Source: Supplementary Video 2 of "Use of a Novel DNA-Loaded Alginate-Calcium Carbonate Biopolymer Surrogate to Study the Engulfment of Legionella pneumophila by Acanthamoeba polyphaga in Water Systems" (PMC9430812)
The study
The authors made alginate-calcium carbonate microparticles resembling stationary-phase L. pneumophila in size, shape, surface charge and hydrophobicity, and test whether they can stand in for the bacteria in studies of uptake by the free-living amoeba A. polyphaga.

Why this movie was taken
It is one of a pair, cited together, comparing live trophozoites early and later in coincubation (0 and 3.5 h). By file order this is probably the 3.5 h one, but no label confirms it. Trophozoites are in dechlorinated, filter-sterilised tap water at 30°C, with about 200 particles added per amoeba. Single panel: confocal bright field (grey) merged with fluorescence (red) from particles stained with alizarin red-S, which binds their calcium. No bacteria are present. Methods state one image every 15 s; no clock is printed. 20 frames. Scale bar 25 µm.

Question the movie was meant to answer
Where are the fluorescent particles relative to the trophozoites, and how do the trophozoites move and change shape?

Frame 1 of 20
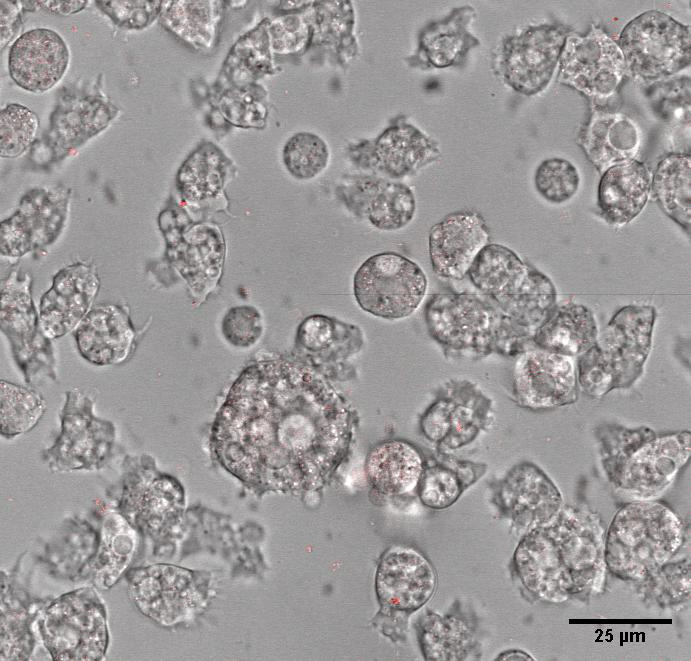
Acanthamoeba trophozoites are grazing amoebae: actin polymerization pushes out broad lamellae and spiky acanthopodia, which grip the surface and help the cell touch prey. In other work, bound particles are drawn into actin-lined phagocytic cups and sealed into vacuoles, while a contractile vacuole expels the water that floods in by osmosis, a heavy load in tap water. Here inert, Legionella-sized particles replace the bacteria, so any uptake would reflect the amoeba's own feeding machinery, without bacterial effectors.

The population is mixed. Many trophozoites are spread and polarized, with ragged, spiny margins and vacuole-packed cytoplasm, so they look actively motile. Others are smooth spheres, some only about 10 µm wide, probably rounded and weakly attached; they show no clear double cyst wall. One giant cell, about 35 µm across, may be multinucleate or a fusion product, but this frame cannot settle that.

Alizarin-stained calcium appears as a few compact clusters at or within cell outlines, a few patches between cells, and faint specks over many granular cells. The clusters fit bound or engulfed particles, but one optical plane cannot separate inside from above or below, and the faint specks could be autofluorescence, released dye or noise. Few particles lie free in this plane, consistent with uptake but also with settling out of focus.

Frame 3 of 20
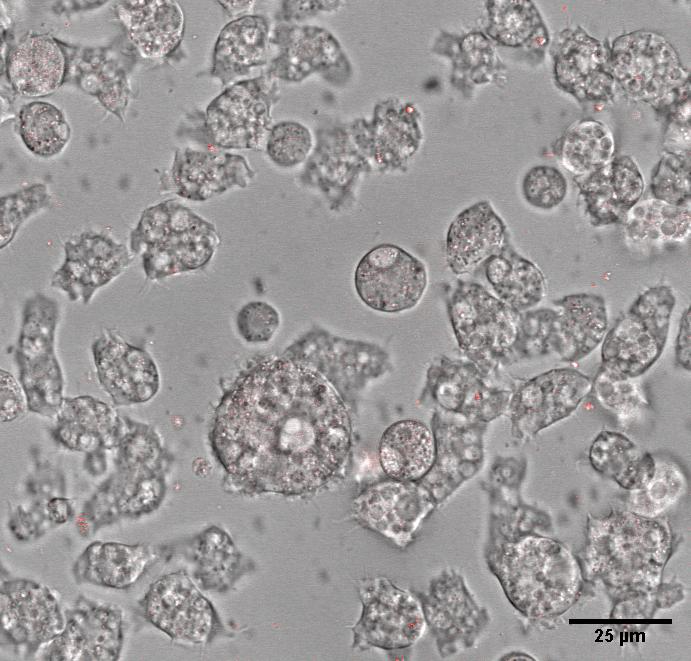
Over about 30 s by the stated rate, the motile trophozoites crawl and reshape, while the giant cell and a large smooth sphere stay put. The cell beside the giant one flattens into a broad lamella, and its large round vacuole disappears by the intermediate frame: probably contractile-vacuole discharge, though it may have left the plane. Another stretches beside a rounded cell, and a third narrows into a lobed process. Such changes presumably need actin assembly at the front and myosin-driven rear retraction.

One trophozoite near the centre keeps a compact particle cluster beside its vacuole through all three images as it spreads. A second, near the lower edge, also keeps a cluster through all three as it changes from a round body with a thin veil to a broader, spiny cell and shifts several micrometres. This co-movement favours a bound or engulfed cargo over a chance overlap, but cannot show that the vacuole membrane has sealed. The smallest spheres shift a few micrometres in different directions, so they are probably loosely attached and nudged or creeping, not carried by one flow. Other clusters still lie outside cells, so uptake is incomplete.

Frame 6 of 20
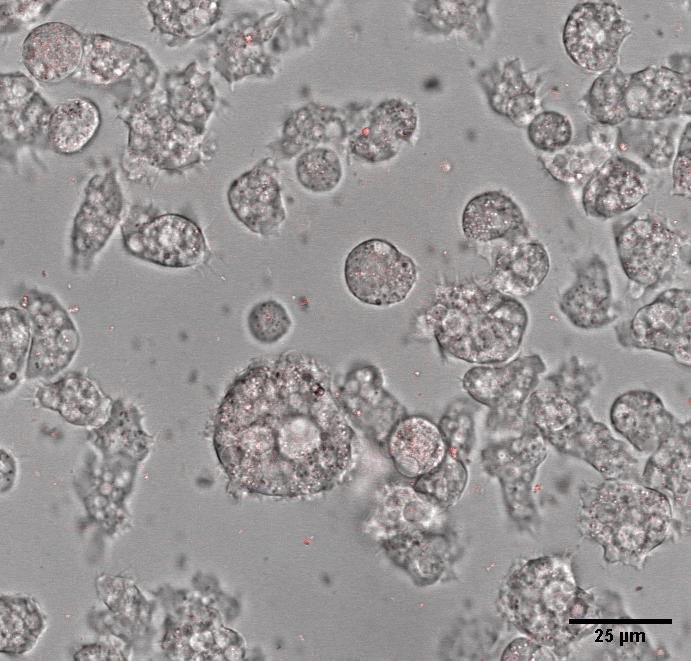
Adhesion and contraction separate two overlapping trophozoites here. A narrow-waisted cell to the right of the giant one advances its front about 8 µm over 45 s (roughly 10 µm/min), while its rear lies over a large rounded neighbour until the last step. It then comes clear with a tapered tail, as expected if actin drives the front and myosin pulls the rear free. The giant cell stays put while its pale central vacuole seems to widen; probably a contractile vacuole filling. The large smooth sphere loses its vacuole within 15 s, then a small one regrows at the same edge while a bulge on its flank keeps its place. Discharge and refilling explain that better than rotation, so the cell is probably alive.

One earlier inference now looks weaker: the cluster beside the central trophozoite's vacuole fades, then is lost, so it may have been passing above or below. The lower-edge trophozoite keeps its cluster for one more image before crawling out of view. Several clusters between cells change place every 15 s, as drifting particles would. A better candidate for binding is the cluster held for the last three images where a trophozoite curves around the small granular sphere, but engulfment remains unproven.

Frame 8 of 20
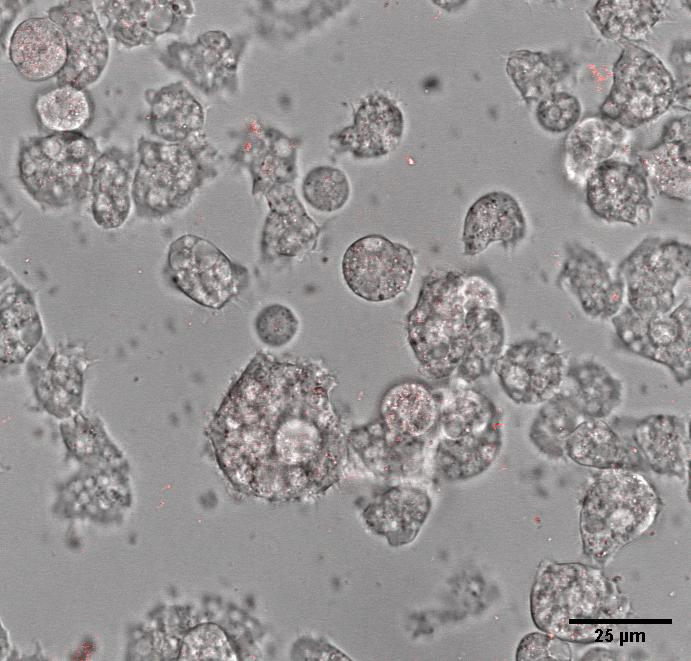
The giant cell now shows that it is alive and attached: its round margin becomes angular, with a straight flank, a corner and a notch, as expected if cortical tension and adhesion are redistributed locally. Its pale central vacuole persists without discharging, so calling it a filling contractile vacuole remains tentative. In the large smooth sphere, by contrast, the regrown vacuole keeps widening in place.

Smaller trophozoites keep crawling. The oval one left of centre travels about 12 µm in 30 s, carrying its vacuoles along. At lower right, a broad, spiny trophozoite loses most of its acanthopodia and draws into a smooth teardrop between the second and third images, probably as actin spikes are disassembled and myosin contracts the cortex.

The cluster beside the small granular sphere has not been swallowed. A cluster, probably the same one, lies between two trophozoites and then at the outer edge of the overlapping pair, about 12 µm from where it began. That fits surface attachment or displacement by the cells better than a sealed vacuole, weakening it as an engulfment candidate.

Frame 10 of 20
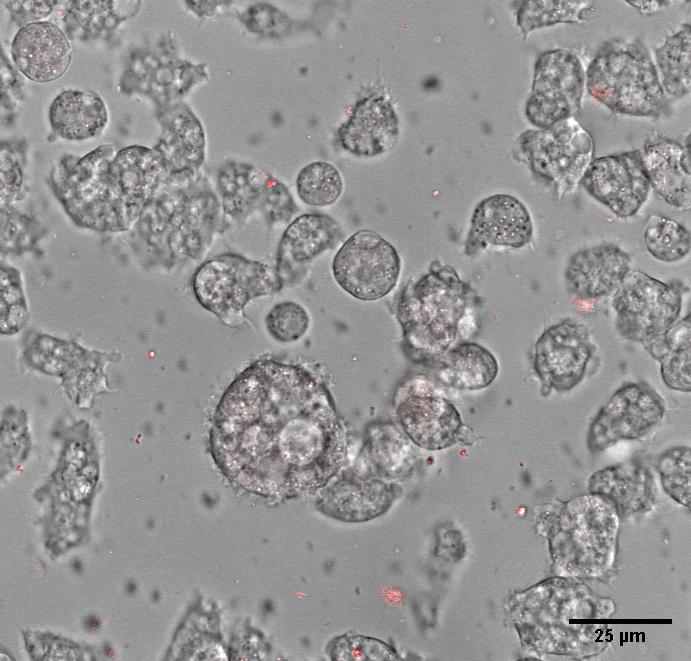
The giant cell's cortex recoils: the straight flank and notch disappear within 30 s and the margin rounds again, so that earlier reshaping was transient and not the start of crawling. Its pale compartment still has not discharged, which further weakens the contractile-vacuole reading. In the large smooth sphere the refilling vacuole is now wide and clear and bulges at the cell edge as a lens, while the separate bulge on its flank is drawn in. Steady growth at one site fits a contractile vacuole better than a bleb.

Left of centre, the oval trophozoite pushes out a clear, organelle-free veil, as expected where a dense actin meshwork excludes vesicles. Another crawls over or under the speckled sphere, trailing a spiny rear.

The best new contact is at upper right: a trophozoite's margin advances until a diffuse particle patch, previously just outside, lies within its outline for two consecutive images. This could be capture, or the cell sliding past particles in another plane. Elsewhere, compact particles remain free between cells.

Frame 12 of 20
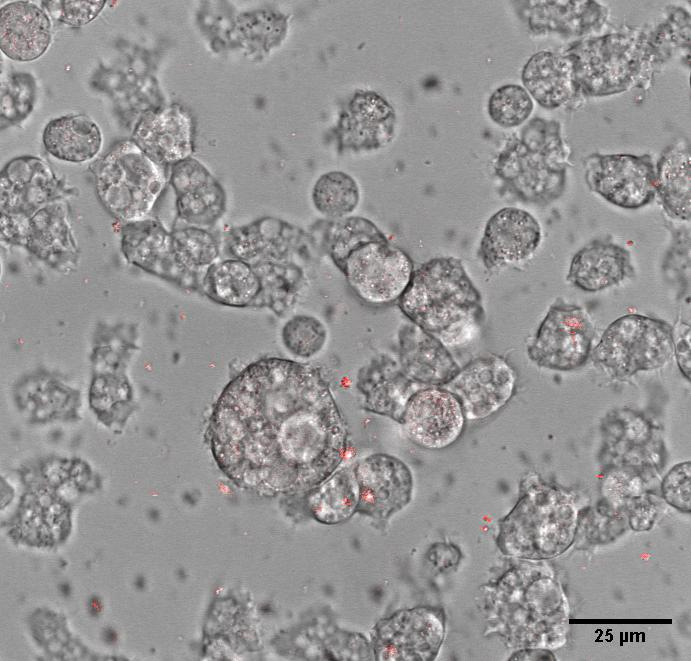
Trophozoites are pushing past one another and displacing passive neighbours. The spiny cell lapped over the speckled sphere comes clear on its left, and the sphere ends about 5-6 µm away, consistent with traction or pushing by crawling cells. The large smooth sphere is also shifted, and now touches a trophozoite on each side. Its clear edge pocket collapses within the first 15 s, about 1:45 after its previous loss, as a second vacuole discharge would, although contact with the neighbours could also hide or turn it.

The upper-right capture candidate weakens: a patch, probably the same one, lies just outside the margin after 15 s and is then lost.

A new candidate appears in the trophozoite right of centre. A diffuse cluster first lies a few micrometres beyond its margin; 15 s later a compact spot shows within its outline, then a larger, streaked patch as the cell turns angular. The outside cluster is a possible source, but no particle was seen crossing the edge, and the streaks suggest movement during scanning, so cargo in a vacuole and a particle passing above remain equally possible. Clusters also overlie the two rounded cells beside the still-stationary giant.

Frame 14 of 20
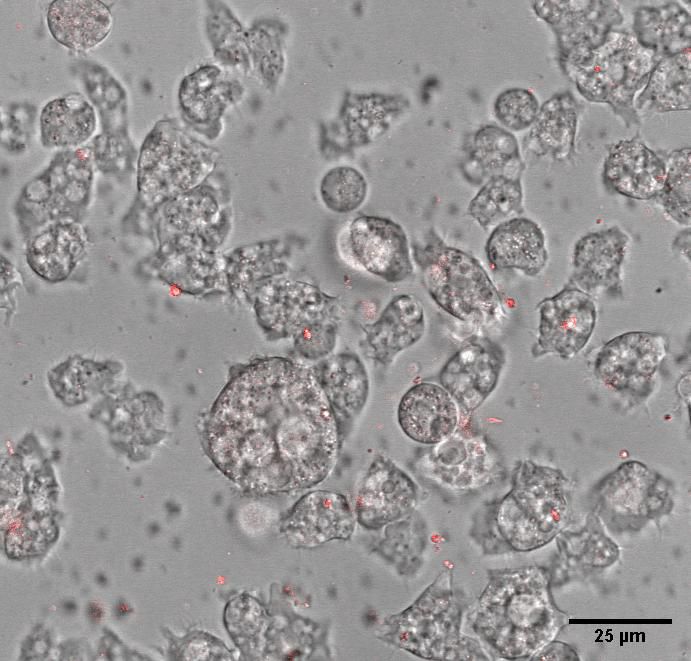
The best uptake candidate so far has strengthened. The trophozoite right of centre keeps a particle patch within its outline through three successive images, as the cell rounds and then becomes angular again. The patch sits near the right edge, then near the middle, as vacuolar cargo carried by cytoplasmic flow would, though a particle riding on the cell surface could do the same. A sealed vacuole is still not shown. At lower right, a cluster just outside a large trophozoite's margin is probably the one inside its outline 15 s later, a new candidate resting on one image.

Rounding looks reversible: one of the two rounded cells beneath the giant spreads into a wider, ragged trophozoite, presumably by rebuilding adhesions and actin protrusions. That argues against encystment for this cell. Another trophozoite shifts about 9 µm, smooths into an oval and presses against the giant's flank, while the giant stays put.

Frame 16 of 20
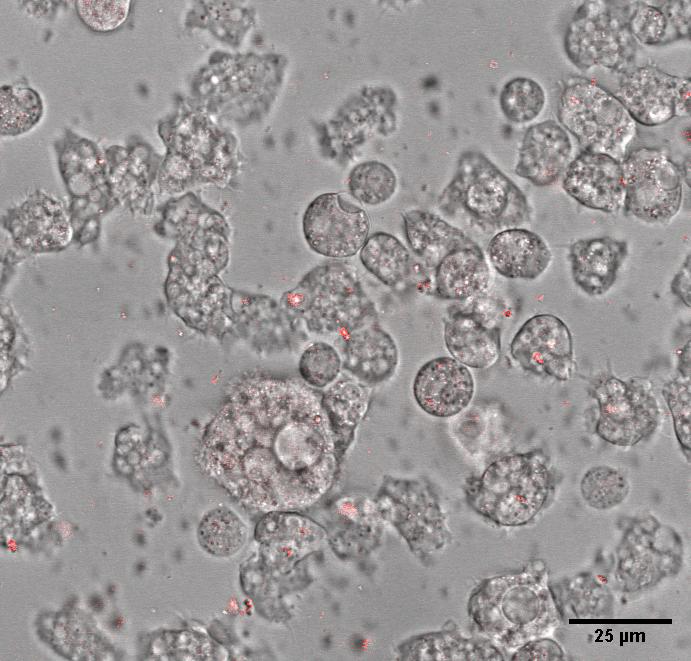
The trophozoite right of centre is behaving increasingly like an amoeba carrying cargo. It crawls about 8 µm and rounds up, and the particle patch stays within its outline, now for five successive images. Joint displacement makes a passing particle unlikely, though a cluster stuck to the cell's upper or lower surface would also travel with it, so a sealed phagosome remains unproven. The large lower-right trophozoite also retains a probable cargo for three images, shifting inward from its edge, but this signal is now small.

The cluster over the small rounded cell above the giant fares differently: it moves to that cell's edge, then lies between two neighbouring trophozoites as the rounded cell separates, arguing against engulfment there.

As an overlying trophozoite clears the large smooth sphere, a lens-shaped pocket reappears at its margin and persists. Recurrence favours a refilling contractile vacuole, although rotation could repeat the view. The giant ends its long spell in place: in the last 15 s its body shifts about 4-5 µm away from the rounded cell above it, with no leading lamella, so weakened adhesion or pushing by its neighbours is more likely than crawling. Its pale compartment is sharply outlined and undischarged.

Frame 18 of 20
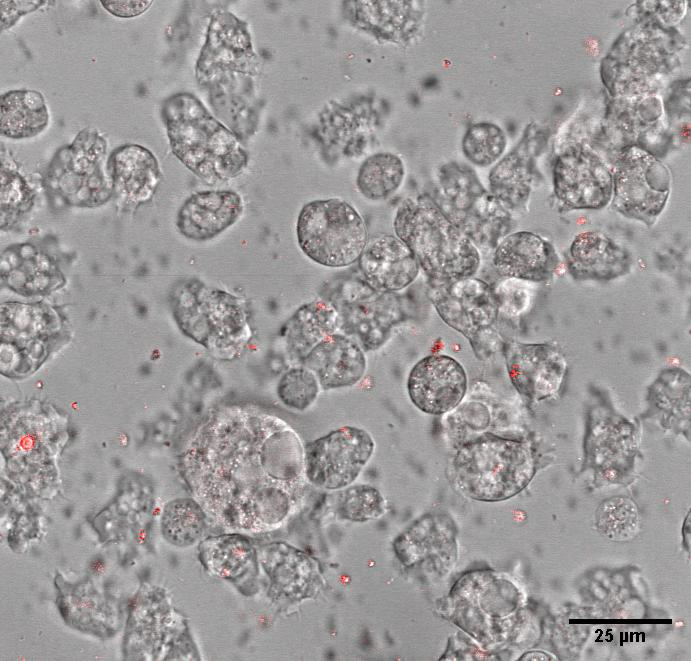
The giant cell keeps moving: its body shifts about 3.5 µm in the first 15 s and about 5.5 µm in the second, when it also draws away from the trophozoite at its flank, which fills out into a broad oval. Pushing by neighbours or weakened adhesion could explain this; no leading lamella is evident. A small speckled sphere ahead of it shifts about 10 µm, perhaps because the giant pushes it. The giant's pale compartment now lies flattened against the cortex, as a contractile vacuole nearing discharge might, though rolling of the travelling cell would also bring it there.

In the large smooth sphere, the edge pocket enlarges, then vanishes, about 1:45 after its previous loss. The sphere also moves several micrometres, so rotation remains possible, but a third loss at a similar interval favours filling and expulsion.

The trophozoite right of centre keeps its particle patch for a seventh image, now at its margin: movable cargo or a surface-bound cluster. The large lower-right cell also keeps its small signal, and a rounded cell beneath the giant holds patches within or at its outline in all three images. Elsewhere, a cluster touches a rounded cell without a visible cup, and a ring-shaped signal appears within a far-left trophozoite, either particles around a vacuole or a defocused particle.

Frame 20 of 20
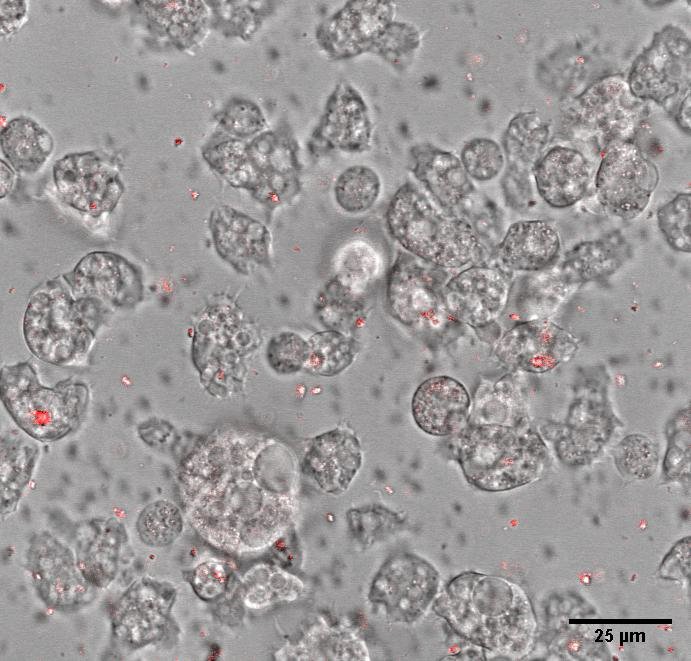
The far-left trophozoite now becomes one of the stronger uptake candidates. Its particle signal stays within the outline for three images, while the ragged, spiny margin becomes smooth and deeply notched in the last 15 s. The signal changes from a ring to a compact patch, as cargo shifting in focus might, though no capture or vacuole seal was seen. The trophozoite right of centre carries its patch into a ninth image while stretching out, the large lower-right cell keeps its small signal into a seventh, and the rounded cell beneath the giant still holds particle patches. By contrast, the cluster touching the other rounded cell is gone, so that contact did not lead to visible uptake.

The giant cell moves another 5 µm or so without a leading lamella, about 17 µm in all over its last 75 s, probably passively. Its large pale compartment persists, weakening the suggestion that it was about to discharge. The large smooth sphere disappears from its place, probably detaching or leaving focus; a bright, defocused body nearby is smaller, so it is more likely another lifting cell.

The trophozoites end the movie motile, with a few particle patches travelling with cells and many still outside. This supports association and probable uptake, but internalization remains unproven.

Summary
*Acanthamoeba* trophozoites crawl by actin-driven protrusion, grip with spiny acanthopodia and retract their rears, presumably by myosin contraction. Grazing brings their surfaces against particles, which their own phagocytic machinery could engulf. By the stated rate, the movie covers about 4 min 45 s.

Motile cells spread, separated and pushed neighbours throughout. One advanced its front at about 10 µm/min (0:30–1:15), then freed its tail. Another lost its spines and became a teardrop by about 1:45. A rounded cell probably respread by about 3:15, so rounding can be reversible. The giant cell reshaped briefly near 1:45, otherwise stayed put until about 3:30, then shifted roughly 17 µm by 4:45, probably passively.

Early particle contacts mostly failed: clusters drifted away or ended up between cells, though one trophozoite at the lower edge kept a cluster from 0:00 to 0:45, then left view. From 2:45 to 4:45 one trophozoite right of centre kept a patch while it crawled, rounded and stretched. A large lower-right cell kept a smaller signal from 3:15, a rounded cell beneath the giant held patches from 3:45, and a far-left cell kept a signal from 4:15, all to the end. No complete engulfment was captured.

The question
The movie answers this partly. Particles occupy several positions: free between cells (frames 6, 12, 20), at cell margins, and within some outlines. The strongest association is the trophozoite right of centre (frames 12–20), followed by the large lower-right cell, where a cluster just outside the margin (13) is followed by one inside (14–20), then the rounded cell beneath the giant (16–20) and the far-left one (18–20). Shared movement supports carriage by the cell, but one optical plane cannot separate vacuolar cargo from surface-bound clusters. Faint specks over many cells cannot be counted as particles.

The motility half is answered clearly. Trophozoites extend lamellae and spines, crawl, stretch, notch and round within 15–45 s, while small spheres mainly drift or are pushed (frames 1–20). The movie cannot show change over 3.5 h or compare particles with *Legionella*.

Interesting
1. The giant cell's pale compartment is wider late (frames 16, 20; about 11 µm) than in frame 1 (about 9.5 µm), with no discharge seen. It could be a slowly filling or failing contractile vacuole, or a fused digestive vacuole. Low confidence, since focus also changes its apparent size. Test: image stacks with a contractile-vacuole marker, a fluid-phase dye and nuclear stain, while varying osmolarity.

2. The large smooth sphere loses a clear pocket three times, at about 0:45, 2:30 and 4:15, and the pocket regrows between losses (frames 5–10, 13–17). Even spacing of about 1:45 suggests a rounded cell still pumping out water. Moderate confidence: neighbours partly hide the second refill, and rotation remains possible late. Test: faster volumetric imaging, and osmolyte to slow the cycle.

3. Visible particle clusters rise about fivefold, from roughly 10 in frame 1 to 50 in frame 20, many between cells. Particles may be settling into focus, or cells may be releasing or dislodging them. The increase is clear, but its cause is not. Settling would fit recent addition or disturbance. The companion movie shows a field crowded with in-focus particles from its first frame, which could be either settled late or not yet eaten, so the presumed 3.5 h label deserves checking. Test: confirm timing, image particles without amoebae, and use an outside-only quench to follow release.

